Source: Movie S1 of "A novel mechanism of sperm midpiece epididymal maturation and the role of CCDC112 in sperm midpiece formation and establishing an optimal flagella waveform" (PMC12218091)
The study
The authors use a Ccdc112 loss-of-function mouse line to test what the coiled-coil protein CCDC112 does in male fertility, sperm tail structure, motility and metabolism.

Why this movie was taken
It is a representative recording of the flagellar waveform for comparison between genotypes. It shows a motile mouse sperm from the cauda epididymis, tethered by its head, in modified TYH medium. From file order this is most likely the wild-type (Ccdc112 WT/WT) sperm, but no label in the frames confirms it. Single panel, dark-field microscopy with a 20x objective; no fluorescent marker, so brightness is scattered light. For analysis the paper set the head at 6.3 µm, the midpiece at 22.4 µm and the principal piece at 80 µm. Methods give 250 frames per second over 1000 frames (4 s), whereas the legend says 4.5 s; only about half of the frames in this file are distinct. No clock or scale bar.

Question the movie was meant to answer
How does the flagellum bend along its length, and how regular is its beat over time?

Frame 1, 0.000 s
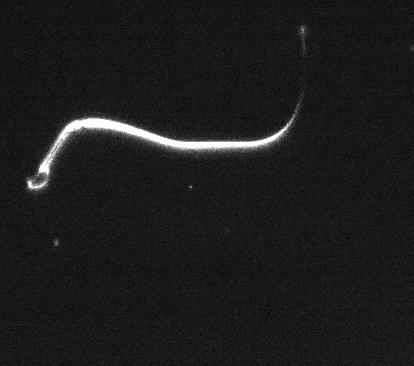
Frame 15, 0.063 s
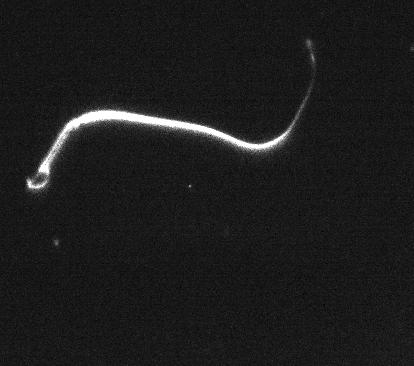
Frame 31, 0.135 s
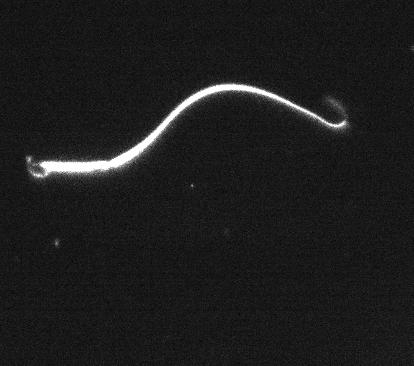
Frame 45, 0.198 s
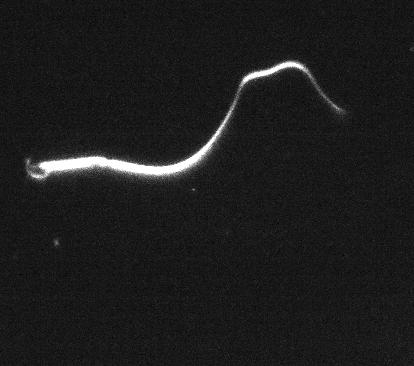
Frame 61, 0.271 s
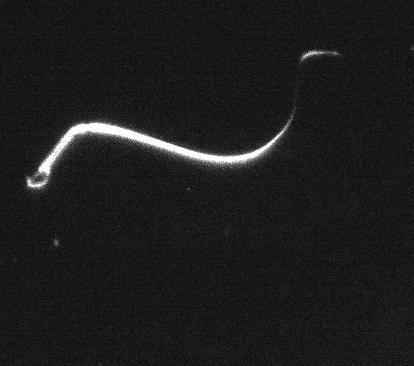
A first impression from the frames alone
A free particle acts as a flow tracer: it rocks with the beat in place, then is carried tipward once the tail rotates close to it. Seen: up to about 1.5 s the speck stays near one place and shifts back and forth with beat phase by roughly 1-3 µm, with the excursion seeming to grow as the tail comes nearer. From about 1.8 to 3.7 s it advances along the tail toward the tip, roughly 45 µm in projection. Using the known midpiece length as a ruler, that is very roughly 20-25 µm/s if the time base holds. The speck near the head does not move, so stage drift does not explain this. Established: at this scale a reciprocal motion gives no net transport, whereas a travelling bend pumps fluid tipward along a tethered tail. Inference: the particle passes from a mainly oscillatory far field into the pumping layer near the flagellum, giving an independent readout of the cell's hydrodynamic output. The notes ignore it.

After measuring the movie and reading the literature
A beating sperm tail carries a drifting speck
One tiny free speck beside one tethered mouse sperm rocks in place while the tail beats some micrometres away, then is carried about 45 micrometres once the tail sweeps across it, roughly as slow-fluid physics predicts from the tail's own movement.

This is one particle beside one sperm. What could not be tested comes first: whether the tail touches it when closer than 2 µm, how high it floats, whether a second particle behaves alike, and whether genotype matters. The only other movie has no free particle near the tail.

A sperm tail pushes fluid as it beats, and a drifting speck can show where that fluid goes. The first reader's observation holds. The speck was found in 320 of the first 438 kept frames. In the first 5 intervals it goes nowhere, under 1 µm each, while its rocking grows from 0.7 to 3.0 µm as the tail's closest approach falls from 13 to 3.5 µm. The tail first sweeps across it at 1.3 s. The next 3 intervals carry it little and unevenly (0.6, 2.5, 0.9 µm); the last 6 carry it 5-8 µm each, for 47 µm in all. About half of the late movement is seen in consecutive frames; the rest falls where the tail hides the speck. Static specks do not move, and remote free specks drift 2-8 µm.

The cause is inferred through a model. From the traced tail I computed the viscous flow near a glass wall. It matches the speck's velocity with correlations of 0.89-0.94 early and 0.78-0.82 late; a delay of four kept frames breaks the match. Heights chosen on early frames alone explain 83% of early and 58% of later velocity variance. A reversed tail reverses the transport. So the speck is mainly carried by flow from the tail (0.8).

Several measurements go against a full account. The model predicts early carriage that does not occur and too little later, above all in y (9.8 of 28.5 µm). In 2 of 7 long gaps its x displacement has the wrong sign. Its late misfit is large even beyond 12 µm, so contact alone would not explain it. It does not predict the remote specks' drift. Without the slow rotation it still carries the speck, though less far, so rotation is a contributor, not shown to be the trigger.

The source paper computes dissipation from the waveform and shows no tracer in the text passages, Fig. 4 or legends examined. The nearest paper opened uses the same tethered mouse sperm assay and wall theory; near encounters dominating transport is known for algae, and computed sperm flows have the same ingredients. What remains new is a single tracked example. Added beads around several cells of each genotype would be the real test.

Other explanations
1) Pushing or transient sticking. For: tail centreline within about 1.2 µm in projection on all of the last 6 intervals, late displacement exceeds the model, and about half of it falls in occluded steps. Against: the speck keeps separating by several to about 15 µm each cycle; 22.7 µm of late carriage is in steps where the speck stands clear of the tail; rocking follows the model before any overlap. Not tested below 2 µm. Main cause of the carriage 0.13; contributor about 0.4.

2) Bulk drift, stage motion or sedimentation. Against: static specks stay within 0.2 px; remote specks move 2-8 µm, not 47, and mostly in y. For: adding that drift improves y (18-21 of 28.5 µm). Main cause 0.03; contributor likely.

3) Different particles linked together. Against: short occlusions, similar spot on both sides. For: four gaps of 13-20 kept frames. 0.04.

4) A change of height moves the speck into the faster layer. Its brightness varies, so height may change; not measured. Co-cause 0.2.

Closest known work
Nearest opened: PMC8159377 (passages), tethered mouse sperm, same assay, resistive-force theory near a wall; its discussion cites particle tracking and PIV around other beating filaments (Guasto 2010, Drescher 2010). Differs: passages returned describe no tracer tracked around the mouse sperm.

PMC4992151 (passages): colloids with Chlamydomonas; rare close encounters (about 65% of jumps at impact parameter 2 µm or less) give jumps averaging 12.6 µm. Same: large net transport needs a near encounter. Differs: free-swimming alga with front flagella.

PMC6197292 (passages): flow around human sperm computed from digitised waveforms; pusher mean plus large oscillating lateral forces. Same physics. Differs: computed, human, no tracked tracer in the passages returned.

PMC9630545 (abstract only): micro-PIV around cells, not a sperm tail.

Left as new: one tracer followed from outside to inside the envelope of one tethered mouse sperm and compared with flow from the same tail. Searches found no such case, but cover only titles and abstracts of open papers.

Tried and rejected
Nearest-neighbour tracking lost the speck after t232; replaced by a least-cost path with gaps. Earlier centreline tracers crashed or failed in 169 frames; replaced by a ridge-weighted path that still misses some faint distal tails, filled by interpolation in time. Uniform drift added to the model only partly mends y. Distance alone is a loose predictor (Spearman -0.58, p=0.03, 14 intervals): two intervals with overlap gave under 1 µm. Test of whether misfit grows only near the tail: not so; residuals are also large beyond 12 µm late. Contact within 2 µm could not be tested because no velocity is measurable there.

